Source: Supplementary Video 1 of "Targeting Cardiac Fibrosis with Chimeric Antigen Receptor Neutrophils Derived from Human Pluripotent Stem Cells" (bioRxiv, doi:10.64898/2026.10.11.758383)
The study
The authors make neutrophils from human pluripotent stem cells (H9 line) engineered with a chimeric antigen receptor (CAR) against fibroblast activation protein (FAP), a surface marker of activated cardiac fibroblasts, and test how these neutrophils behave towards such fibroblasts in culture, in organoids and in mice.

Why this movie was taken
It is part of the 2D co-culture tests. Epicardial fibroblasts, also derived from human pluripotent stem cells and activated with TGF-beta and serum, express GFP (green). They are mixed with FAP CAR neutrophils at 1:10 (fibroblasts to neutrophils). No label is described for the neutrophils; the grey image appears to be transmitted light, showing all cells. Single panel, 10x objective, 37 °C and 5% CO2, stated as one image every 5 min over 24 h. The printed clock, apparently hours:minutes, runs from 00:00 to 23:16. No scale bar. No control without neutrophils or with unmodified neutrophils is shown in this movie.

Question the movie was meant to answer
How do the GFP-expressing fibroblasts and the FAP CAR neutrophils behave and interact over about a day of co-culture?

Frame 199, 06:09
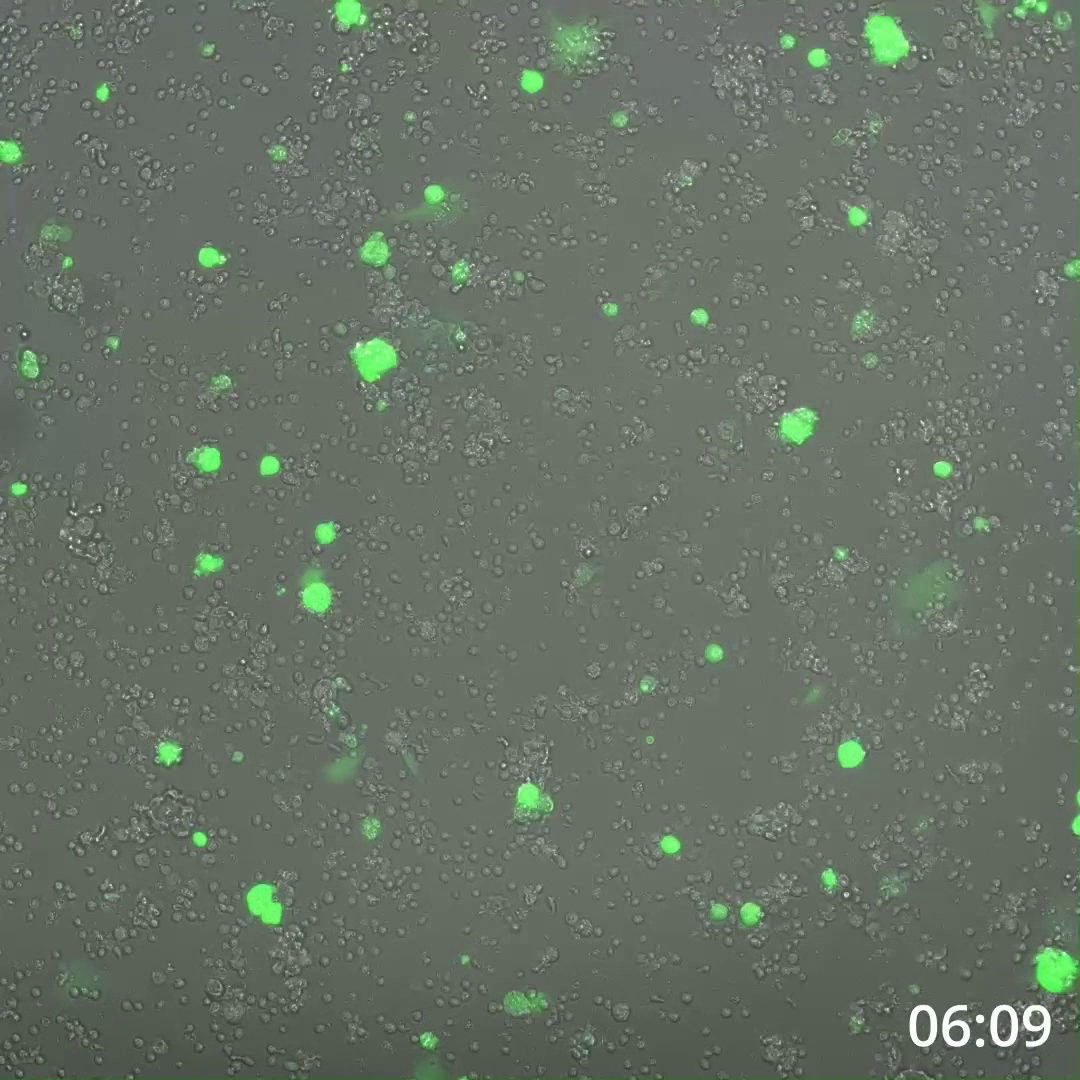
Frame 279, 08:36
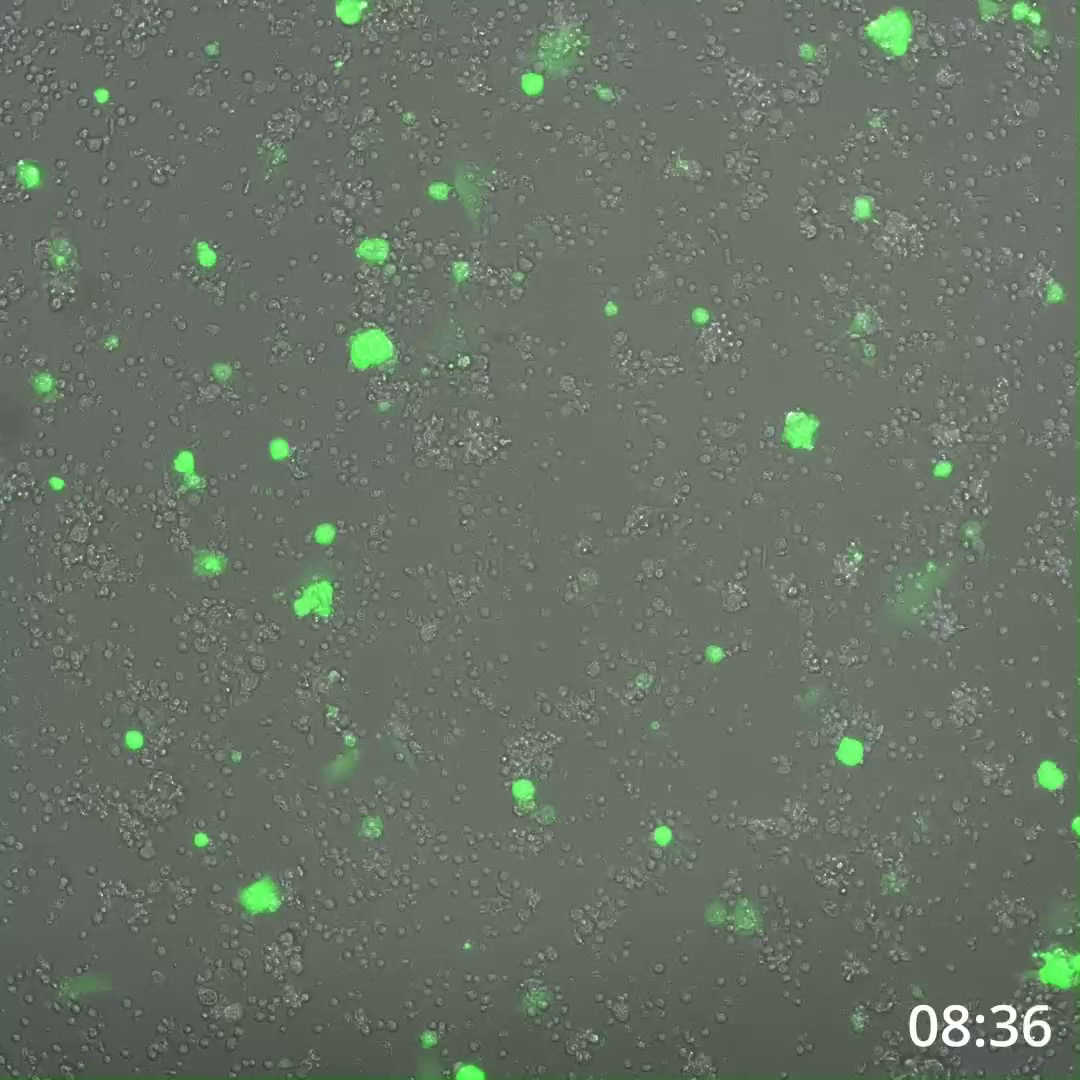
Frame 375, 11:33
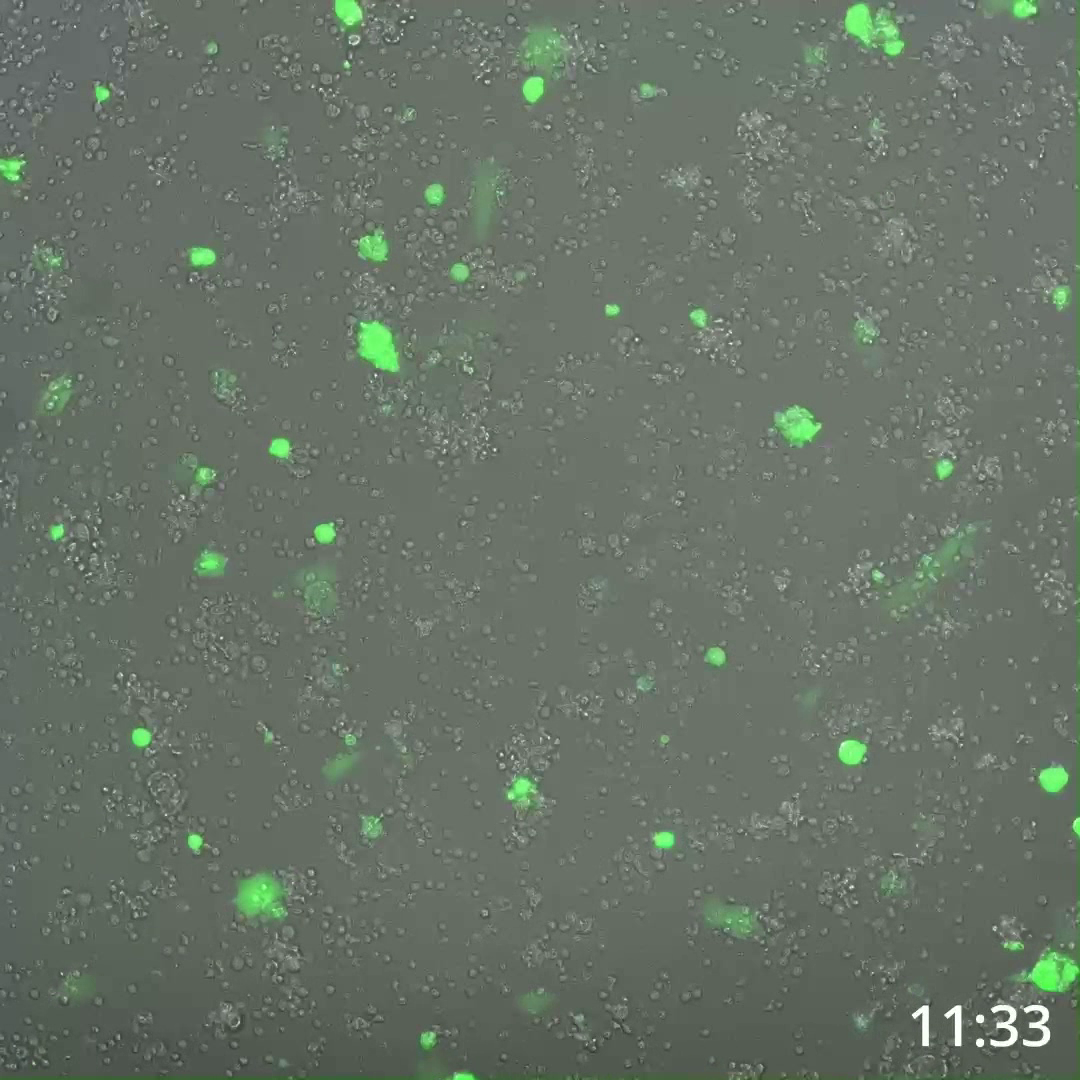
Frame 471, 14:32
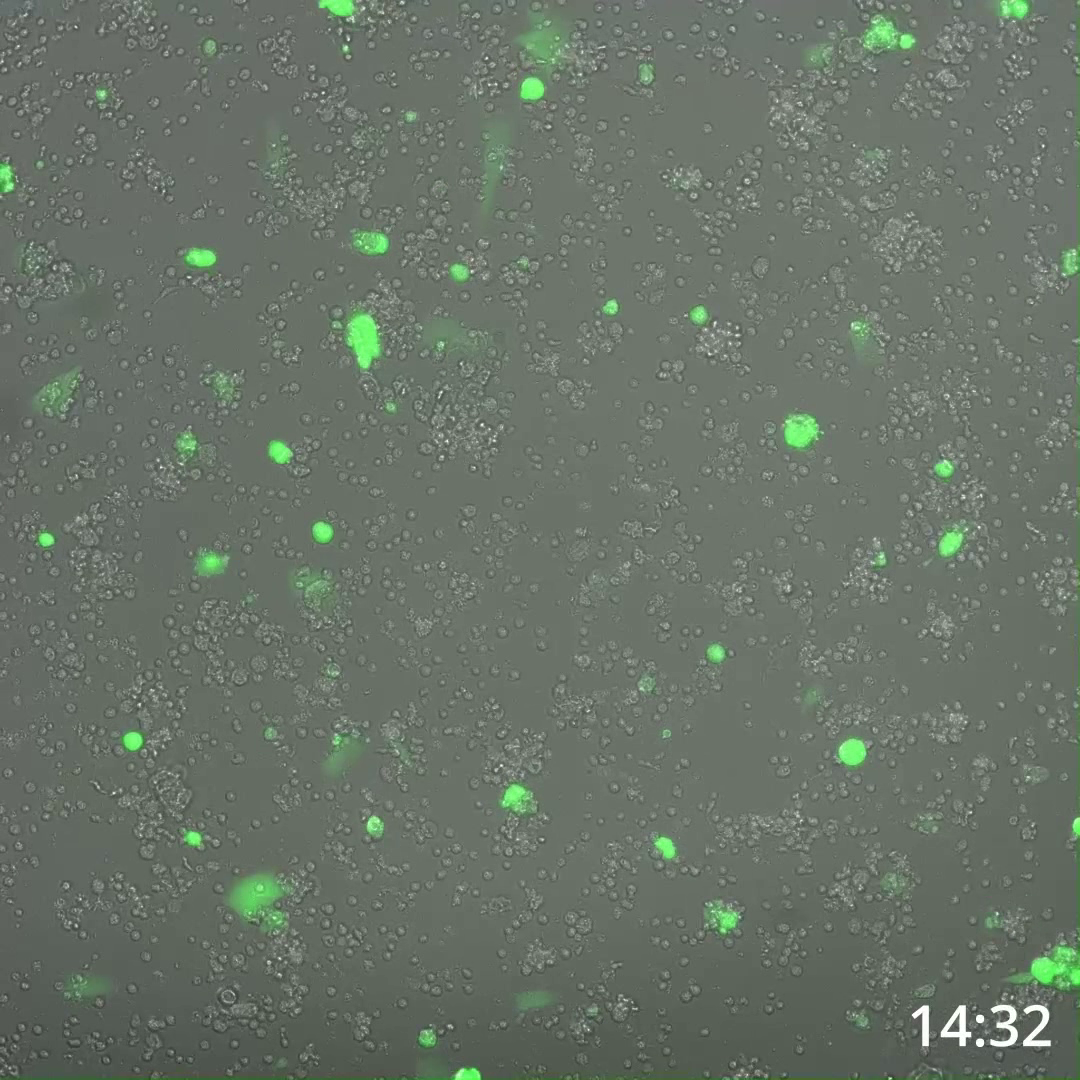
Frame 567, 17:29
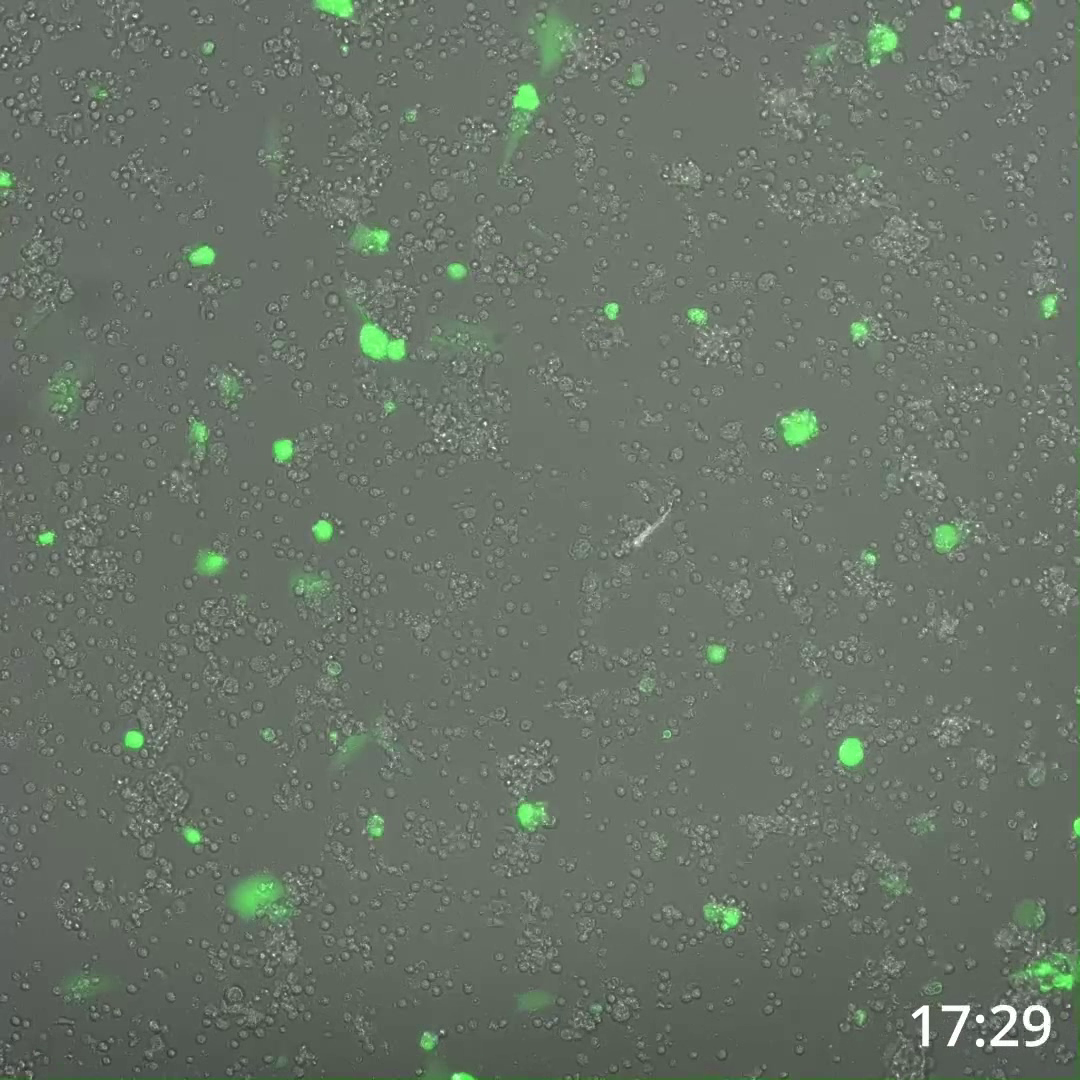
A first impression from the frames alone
Spread fibroblasts retract, stay bright for a narrow 3 to 5 hour interval, then lose GFP. Seen: four spread cells or groups gathered into compact bright bodies (about 04:50, 13:03, 13:05-13:45 and 16:15-16:45) and lost GFP only about three to five hours later (about 08:05, 17:29 onward, 17:50-18:30 and 20:26-20:55). A fifth retracted at 18:58 and is still bright at 23:16, just over four hours later. Established: adhesion loss and contraction with an intact membrane, then delayed rupture, is typical of apoptosis passing to secondary necrosis. Inference: retraction may mark the moment of commitment, so counting GFP loss would place the damaging event hours too late. Neutrophil proteases cutting adhesions, or caspase activation, could be the trigger. Only a handful of cells support the delay.

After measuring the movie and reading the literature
Some fibroblasts ball up hours before they leak
In this co-culture with engineered neutrophils, seven fully collapsing fibroblasts or pairs were found; six pulled in while keeping most of their green protein and lost it one to five hours later, and the seventh was still bright when filming stopped; the cause was not tested.

The cause is untested: there is no death reporter, inhibitor or control movie, and none can be added here. What can be seen is an order. A spread fibroblast first collapses, and only later loses its soluble GFP. I counted seven full collapses of cells or pairs, five in Video 1 and two in Video 2. Six were followed by GFP loss; the seventh, the lower-left body, was still bright 4.3 h later when filming stopped.

In Video 1 the strap cell halves its area at 12:53-13:01 and fades from 17:24. The pair gathers at 13:13-13:38 and fades around 18:00 and 18:30. The fan gathers at 16:24-16:43 and fades at 20:33-20:55. The early case gathers at 04:41-04:48 and becomes a ghost at 07:57-08:05; it is at the top right, not the lower-right edge. A compact lower-right cell vanishes at a similar time but was not spread.

Video 2 shows the detail: collapse into blebs, then a swollen balloon, then a pale ghost in one cell and a fading balloon in the other. Delays there are about 2.8 h and 1-2 h. The narrow three-to-five-hour interval therefore holds in four of six timed events and is not supported as a rule. Video 2 may be the same culture.

The best reading, about 70%, is an apoptosis-like contraction passing to secondary necrosis, which is established biology. Several measurements cut against a stronger claim. Summed green fell by 14-26% at collapse in three of seven events, so the cells keep most, not all, of it. Mild contractions reversed in two cells. Compact bodies not seen to retract also lost green, so I cannot show that retraction raises the risk. About eight dim spread cells or patches did not collapse, although small cells lay on several, and the early top-right cell collapsed with none visibly on it. My detector missed two of five known events. About three quarters of the fall in summed green came before 04:00, mostly from compact bodies and partly perhaps from movement, so this route explains a small part of the decline.

The paper says only that neutrophils contact and disrupt fibroblasts; Fig. 4 gives endpoints and Video 2 displays the event untimed. The nearest opened paper separates slow, often blebbing leakage from abrupt bursting under NK attack. What is left is practical: in these seven events GFP loss trailed visible collapse by one to five hours where it was seen.

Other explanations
As the death mode: (a) another regulated lytic death (necroptosis-like, oxidative, trogocytic), about 20%: ballooning fits, a long GFP-retaining blebbing phase fits less well; no marker separates them. (b) Reversible rounding or mitosis, under 5% for full collapses: ghosts follow and no daughters are seen; but Video 2 cell B narrows and widens again before its final collapse, and half-spread cell (48,384) contracts mildly at 09:41, extends further and keeps its green to 23:16. (c) Focus or display artefact, under 5%.
As the trigger, which the movies cannot decide: CAR-neutrophil attack (about 55%); protease-driven detachment or anoikis is one version of it. Spontaneous, culture or light damage about 30%; unresolved remainder about 15%. Mixed evidence on contact: small unlabelled cells lie on the strap and pair before collapse, but none is visibly on the early top-right cell when it collapses, and small cells also lie on several spread cells that do not collapse. Contact was not quantified.

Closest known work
Nearest, PMC2980494 (opened in passages): NK cells killing 293T. Same: dye loss reports membrane failure; slow leakage (about half with blebbing) versus abrupt leakage with swelling and bursting. Differs: NK effectors, calcein, and leakage described soon after contact; no hours-long retracted, dye-holding stage in the passages read.
PMC5562680 (opened in passages): NK-92MI on MCF7; first target lysis at about 390-500 min; no retraction-to-leak interval found.
PMC10119091 (opened in passages): hPSC CAR-neutrophils on glioblastoma; synapses, ROS, phagocytosis and cytolysis endpoints; no single-cell death sequence found.
PMC13742533 is the source preprint (search hit). PMC8484462 and PMC8428220 were search hits only.
Left as new: only the timing in 7 events of an established death order, in fibroblasts cultured with CAR neutrophils.

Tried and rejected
Regional traces for the lower-left, c and upper-left boxes were contaminated by neighbours. The compact-body tracker gave losses within 4.9 h of 9/27, 7/23, 8/26 and 10/25 for bodies taken at frames 251-531. Many are tracker drop-outs and the pool includes retractors, so no excess risk after retraction is claimed: compact bodies that were not seen to retract also lose green. The change detector returned 4 events: 3 of the 5 known and 1 mild contraction without loss; it missed 2 of 5, so the event count is incomplete and the known set was chosen partly by outcome. Neutrophil contact was not measured (no label).

